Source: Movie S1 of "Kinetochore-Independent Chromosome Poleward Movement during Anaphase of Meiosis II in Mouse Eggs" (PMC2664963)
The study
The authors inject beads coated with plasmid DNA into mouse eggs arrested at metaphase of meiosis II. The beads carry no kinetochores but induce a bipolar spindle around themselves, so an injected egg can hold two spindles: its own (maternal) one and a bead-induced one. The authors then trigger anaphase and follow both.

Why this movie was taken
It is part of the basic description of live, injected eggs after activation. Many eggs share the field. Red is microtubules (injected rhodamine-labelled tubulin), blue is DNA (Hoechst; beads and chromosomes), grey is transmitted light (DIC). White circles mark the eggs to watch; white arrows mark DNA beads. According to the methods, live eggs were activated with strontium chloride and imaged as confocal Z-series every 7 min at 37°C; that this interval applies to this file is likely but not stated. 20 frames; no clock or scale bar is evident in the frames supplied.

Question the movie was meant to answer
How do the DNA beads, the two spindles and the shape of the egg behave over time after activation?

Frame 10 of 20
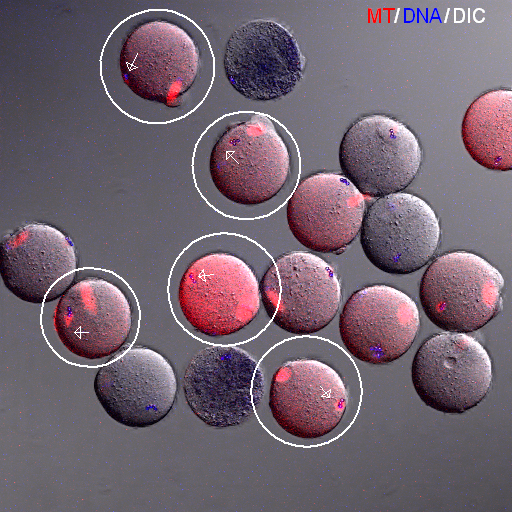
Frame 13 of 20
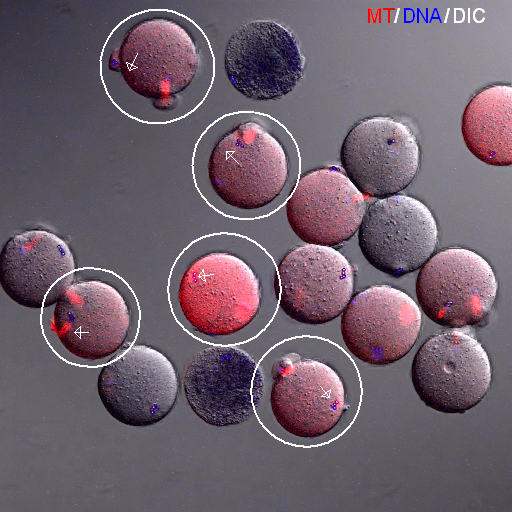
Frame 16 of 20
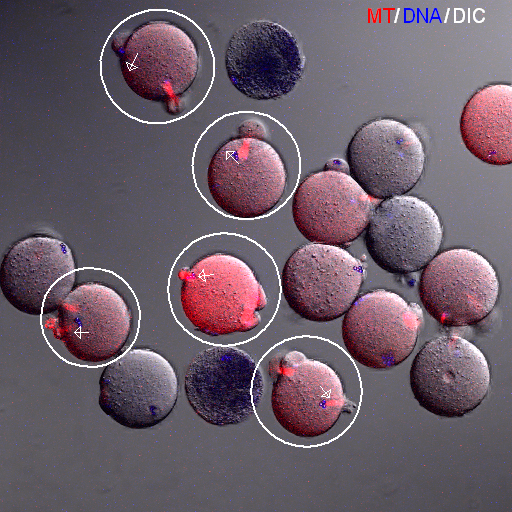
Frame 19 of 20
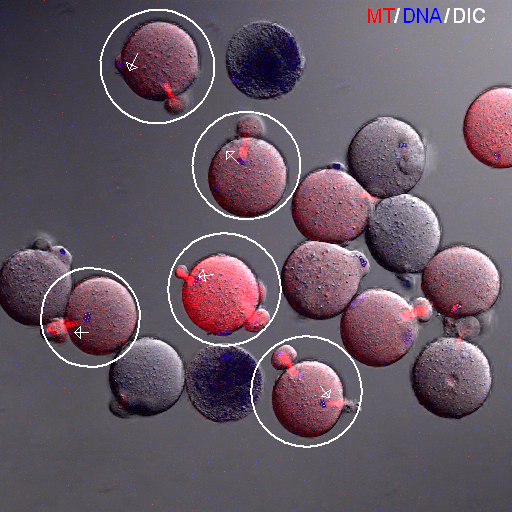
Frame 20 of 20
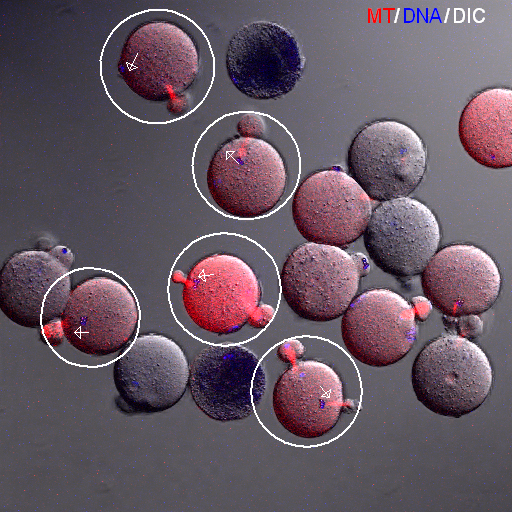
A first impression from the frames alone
Beads may join the maternal spindle and travel to its inner pole as cargo. Seen: the beads leave their cortical site, approach the nearly stationary maternal spindle from about frame 8, lie along its inner half by frame 16 and sit at its inner end near DNA by frames 19-20; only one bud forms. Inference: microtubules of the two chromatin sources may have met and merged, or the beads were caught by the maternal spindle and carried poleward. This would show kinetochore-free DNA being sorted on a spindle it did not build. Overlap in projection remains a serious alternative.

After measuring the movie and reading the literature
Bead DNA ends beside the egg's own spindle
In one activated mouse egg, DNA-coated beads that have microtubules of their own come to lie, in the flat image, beside the egg's own dividing spindle and its inner chromosomes; whether the two spindles really touch or join cannot be tested from this movie.

The tests that would decide this finding, Z-sections for contact and microtubule polarity, cannot be run on this flat movie. What follows is therefore a description in projection, with a cautious reading.

In the second circled egg the beads begin at the left cortex. As anaphase starts they move beside the maternal spindle: centre distance falls from 40 px (frame 1) to 22 (frame 10) and 9 (frame 16), then settles near 12. They finish at its inner end, next to a diffuse DNA patch that is probably the retained maternal chromatids. One clear bud forms, with a small bleb or furrow beside it. The first reader's observation holds, except that the maternal spindle also shifts and turns.

The cargo idea is the weaker part. Red tubulin signal lies against the beads to frame 13, and on their cortical side by frame 10, while 15 px still separate them from the maternal spindle. The paper describes beads moving to one pole of the spindle they built, which could place them at an inner pole without any foreign spindle. Against this, in frames 1-8 the red lies on the inner side, so the switch may be a turn of the bead spindle, and the signal is weak at frames 10-11.

Depth overlap is the serious rival. The other DNA patch and the maternal spindle move as if the egg turned 30-44 degrees, so some of the approach is probably apparent. Rotation alone would need about 80 degrees for the beads, and they stay sharp in DIC to frame 14. But the focus control was noisy, the geometry rests on an assumed radius, and opposite hemispheres remain allowed.

Six eggs with two spindles were examined. The distance falls in three: egg 2, the left circled egg (35 to 15 px) and the right-hand egg (52 to 27, then 31). It does not in three: the top egg (55 to 55) and, by eye, the centre and bottom eggs. Apparent edge contact was measured in one of six. Movie S2 cannot test it.

All five figures and Fig S1 were viewed; none reports convergence. The nearest paper opened shows mouse sperm chromatin within 20 µm of maternal chromosomes joining them or being expelled with them. What is left as new is one egg in which bead DNA with its own microtubules may do something similar from further away. The cause is untested.

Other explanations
1. Egg or spindle rotation plus overlap in depth (about 35%). For: the faint DNA patch and the maternal spindle shift as if the egg turned about 44 and 30 degrees; the bud goes from facing the viewer to profile. Against: the beads would need about 80 degrees and end about 28 px out of plane, yet look sharp in DIC. Limits: that calculation assumes a common radius of 34 px, and the bead start value was clipped to it; the DIC control is weak, because the other egg's beads varied 14-28 without a clean trend. At assumed radius 33-35 px, same-hemisphere geometry allows at most 24-30 px at frames 13-14 against at least 40 at frame 1, but radius 38 px gives 31-32 and opposite hemispheres allow it fully. Not excluded.
2. Beads carried as cargo on the maternal spindle (about 10%). For: at frames 14-19 the beads shift from beside the spindle to its inner end. Against: microtubules of their own before contact, and bead radius already 25 px against 33 px for the spindle centre at frame 10. Not excluded without polarity data.
3. Drift, bleaching or display artefact: positions are taken relative to the egg centre; unlikely to explain a 30 px change.

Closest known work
Nearest: PMC8404465 (opened in passages). Mouse sperm heads injected within 20 µm of maternal chromosomes: signal fused 34%, expelled in polar body 28%, moved away 20%; neither fusion nor expulsion outside 20 µm. Same: foreign chromatin meeting maternal meiosis II. Differs, and what is left as new: kinetochore-free bead DNA with its own microtubules, starting about 36 µm away by an assumed scale, in one egg.
PMC10979973 (passages): sperm DNA captured by worm meiotic spindle after katanin or kinesin-13/ataxin-2 loss; other animal and perturbation.
PMC3179692 (passages): DNA-bead spindles, cortical caps and ectopic polar bodies; no merging in the passages.
PMC2746308 (passages): sperm chromatin-induced ectopic polar bodies; no merging in the passages.
PMC8448345 (passages): furrow contraction and cortical attraction rotate the anaphase II spindle; a possible force, one spindle only.
A Xenopus extract spindle-fusion paper recalled from memory was searched for and not found: a lead only.

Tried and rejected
Automatic tracking with tight crops failed and was discarded; blob lists in corrected crops replaced it. Rigid rotation alone was tested: disfavoured, not excluded. DIC sharpness was tried as a depth check: suggestive only, since its control varied and frames 15-18 are covered by the arrow. Movie S2 was rejected as a time control. Cargo transport was rejected as the main reading, not excluded. My earlier claim that the two spindles probably coalesce was withdrawn: it has no direct test.

